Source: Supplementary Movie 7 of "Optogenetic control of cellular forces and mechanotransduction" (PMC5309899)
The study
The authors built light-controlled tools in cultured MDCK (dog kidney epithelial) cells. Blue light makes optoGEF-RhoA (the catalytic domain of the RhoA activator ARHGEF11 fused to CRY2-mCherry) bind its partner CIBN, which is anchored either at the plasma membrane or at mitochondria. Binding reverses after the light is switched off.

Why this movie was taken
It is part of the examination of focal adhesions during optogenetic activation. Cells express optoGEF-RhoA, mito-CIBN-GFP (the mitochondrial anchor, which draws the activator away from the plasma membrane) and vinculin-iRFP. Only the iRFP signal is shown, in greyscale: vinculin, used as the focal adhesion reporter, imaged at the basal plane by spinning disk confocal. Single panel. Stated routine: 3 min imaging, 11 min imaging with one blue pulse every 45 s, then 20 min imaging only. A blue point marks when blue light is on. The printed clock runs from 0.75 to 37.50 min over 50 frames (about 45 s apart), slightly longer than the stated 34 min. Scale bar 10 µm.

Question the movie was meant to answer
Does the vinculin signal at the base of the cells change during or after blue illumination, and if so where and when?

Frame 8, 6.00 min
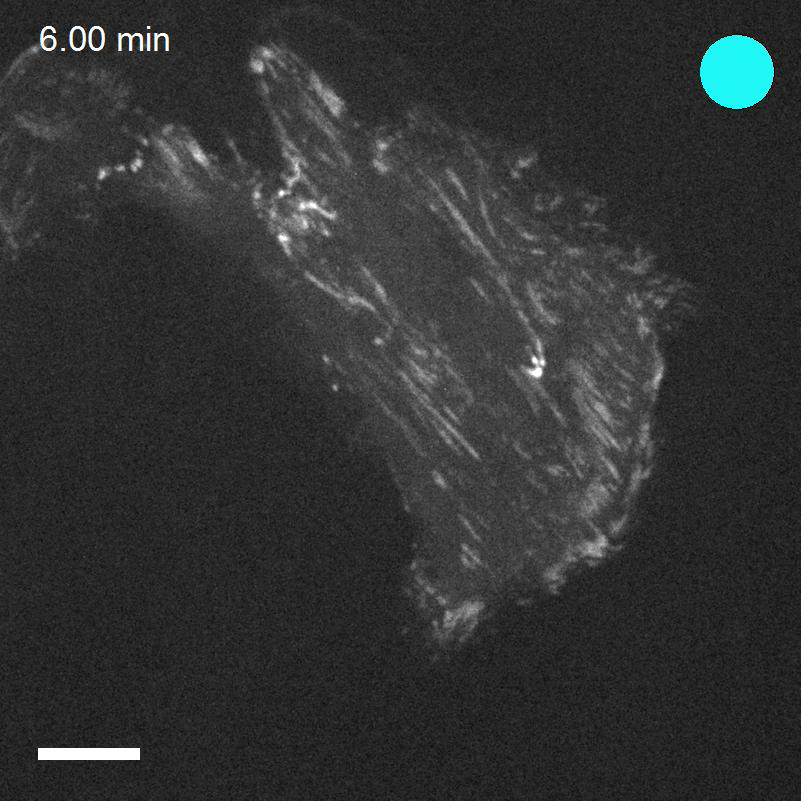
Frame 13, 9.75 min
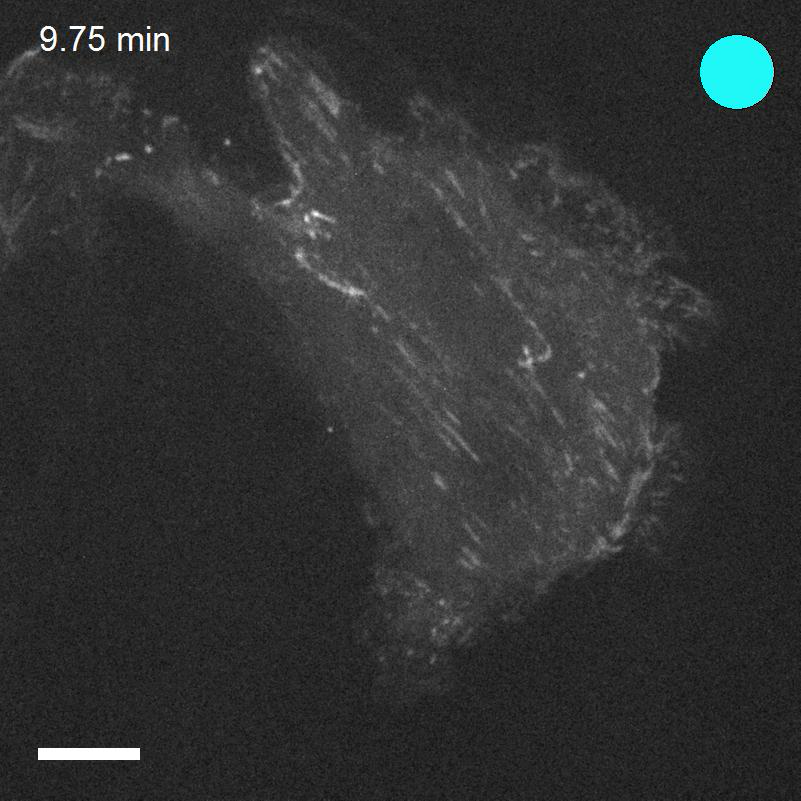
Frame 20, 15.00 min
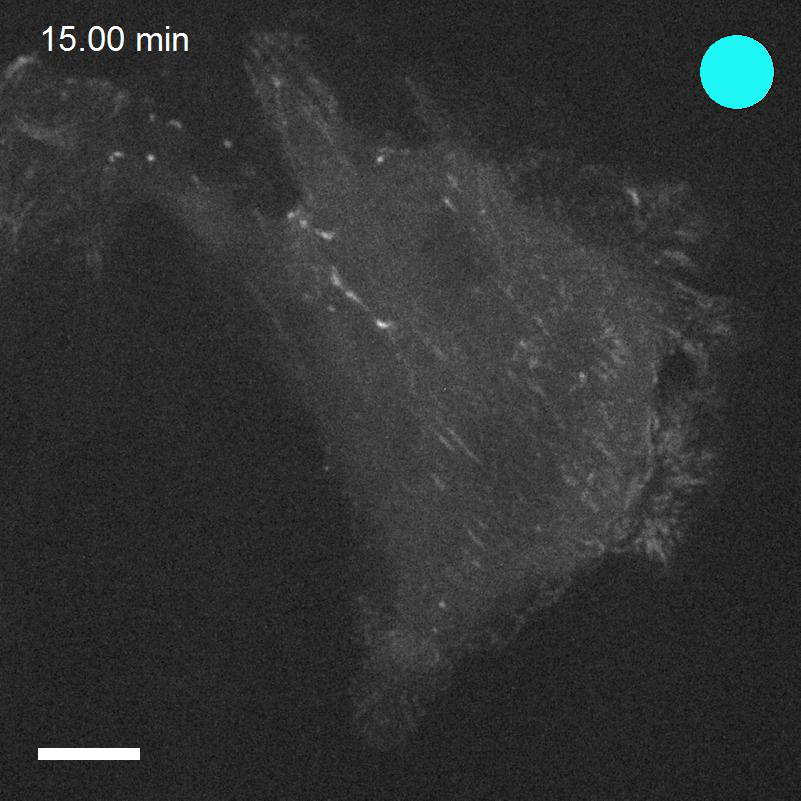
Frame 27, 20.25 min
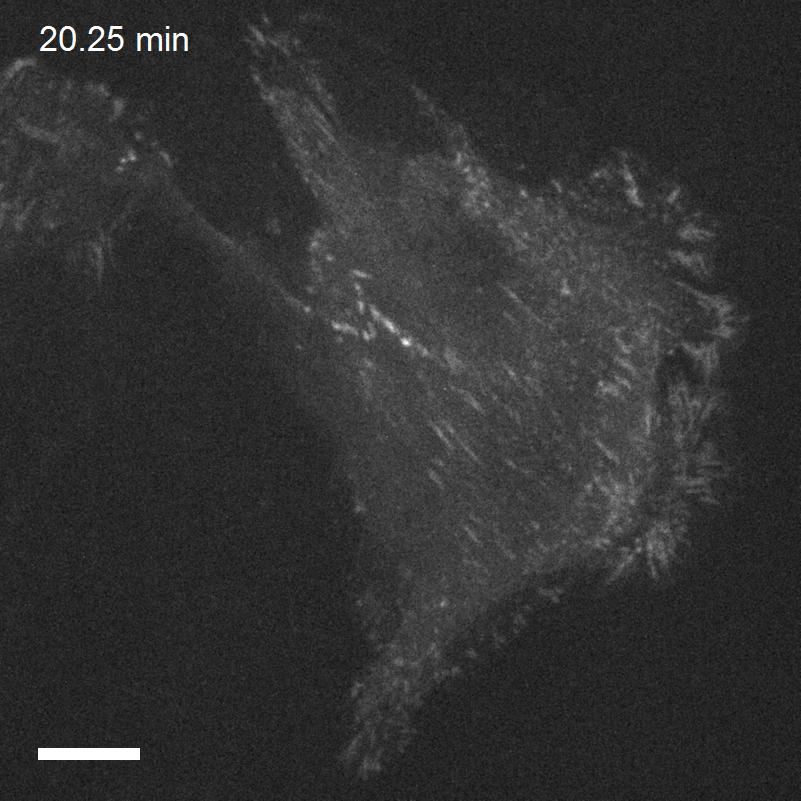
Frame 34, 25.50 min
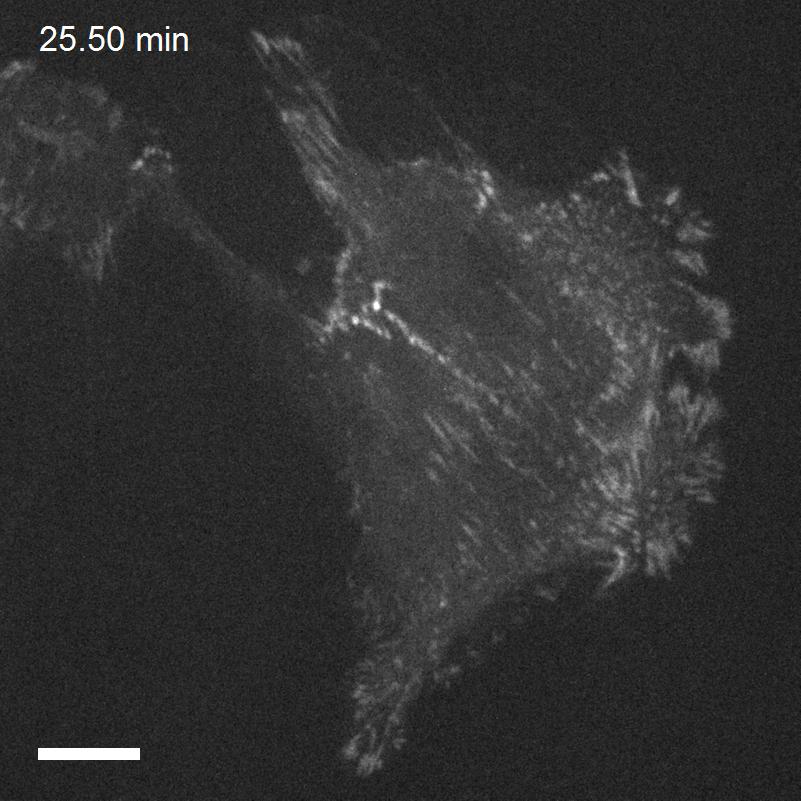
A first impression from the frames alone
One vinculin structure largely survives the light that dissolves focal adhesions, then becomes the brightest structure in the main pair. Seen: while the streaks beneath the body fade to remnants, the curved line stays bright through 15 min, then brightens, straightens and ends in a Y at the free edge. Known: vinculin also binds α-catenin at adherens junctions, and the notes cite MDCK work in which myosin II inhibition spared quiescent junctional vinculin. Inference: the same cells may hold two vinculin pools with different dependence on RhoA tension, and vinculin released from adhesions may become available to the junction. Identity as a border is unproven.

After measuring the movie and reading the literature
Likely cell border keeps vinculin as adhesions dissolve
In one movie of one pair of cells, light that draws a RhoA activator away from the membrane dissolves most vinculin spots, but one beaded line, probably the border between the two cells, keeps most of its signal and grows into the brightest structure once the light is off.

What could not be tested comes first: no cadherin or alpha-catenin marker, no z-stack, and no second vinculin movie among those opened. Everything below concerns one line in one pair of cells.

Vinculin sits where cells grip the surface and where they grip each other. Blue light here moves a RhoA activator to mitochondria, and the paper reports that focal adhesions disappear and return. The first reader noticed a beaded line that did not follow.

The observation holds. From frame 4 to the last lit frame, 85 other bright peaks fell to a median 0.33, with 6 of 85 at 0.7 or more; the line's three starting peaks, ending on two distinct beads, reached 1.01-1.39. Other start frames and search radii gave 1.00-1.52 for the line and 0.29-0.35 for peaks away from the contacts. But soon after light-off the line's beads were at 0.78-0.85, and its integrated core signal was 0.77 at the nadir, against 0.27 for the whole field. "Largely survives" is fair. In recovery the core reached 1.6 times its start; the connected Y, helped by growth and merging, 4.8 times, everything else 0.54. Straightening was not measurable on the core.

I infer a cell-cell border (about 0.8): the line slid about 7 µm past fixed streaks and ended forking between two free edges. A second contact partly kept its peaks, 0.45-0.80, though some persistent dots there lie outside cells.

Evidence against a general spared junctional pool: the branched cluster at the free-edge end fell to 0.24-0.50 and the unidentified hooked line to 0.24-0.43. If either is border, only part of the border was spared. Packing of fixed vinculin is not the whole story, since signal per length barely changed by frame 20, but one plane cannot exclude a height effect. Transfer from adhesions to the line is unsupported.

The paper prints these cells in Fig. 3e with the line visible but unremarked. Its thresholded sum would, by my inference, include it: 25-32% of bright signal at the nadir and about 21% at the end in this movie.

The kind is known: blebbistatin spares junctional vinculin in quiet MDCK monolayers (PMC3215179), while tensed junctions lose it (PMC4661603). What is left is one live, reversible example with a possible overshoot. Co-imaging E-cadherin and paxillin in z-stacks across several pairs would decide.

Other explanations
Geometric condensation of a fixed amount on a slackening border: bead brightening and shortening fit, but the core's total fell with its length and signal per length was nearly unchanged (258 to 240), so packing does not account for the whole; about 0.25 as the main cause. Vertical membrane or focus: a border with height would stay in the section as flat adhesions vanish; not excluded with one plane, no focus jump in cytosol; about 0.15. Durable fibrillar or focal adhesion: opposed by 7 µm sliding beside fixed streaks and the final Y; about 0.1. Debris or vesicles: some persistent dots lie in the cell-free gap, which weakens the third-contact evidence, but do not explain a continuous growing line; about 0.03. Scaling, bleaching or splice: unlikely, since line and streaks share each frame; about 0.01. These are not exclusive: condensation and height effects can coexist with a border.

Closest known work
PMC3215179 (Sumida 2011; opened) is nearest: MDCK monolayers in blebbistatin keep vinculin at quiescent contacts while focal-adhesion vinculin falls; it proposes myosin II-dependent and -independent pools at contacts. Same: cell line, protein, contrast. Left as new: one example of one contact followed live through reversible optogenetic RhoA withdrawal and recovery, in sparse cells. PMC4661603 (opened): the opposite under tension, vinculin leaves HUVEC junctions after Y-27632 and HGF-treated MDCK junctions after blebbistatin. PMC5501900 and PMC5705652: search abstracts only, not opened. PMC5309899 (source, passages read): same movie, line not discussed.

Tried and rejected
Region-wide 'brightest 200 pixels' compares a small path mask with large boxes; replaced by matched tracking. Mid-cell streak box is contaminated by the line late in recovery. Straightening of the core: chord/path 0.90-0.99, no clear trend, so the first reader's 'straightens' is a visual impression of the longer curve only. Search radius 7 raises the line's ratios (to 1.39-1.52) by letting peaks jump to brighter beads, so radius 4-5 is preferred. Early-light rise to about 1.3x includes a cluster fragment joining the line, so not read as vinculin transfer. The third-contact peak picked in a check itself fell to 0.07; broader sampling of that contact gave 0.45-0.80. Checks returned no output and were rerun.

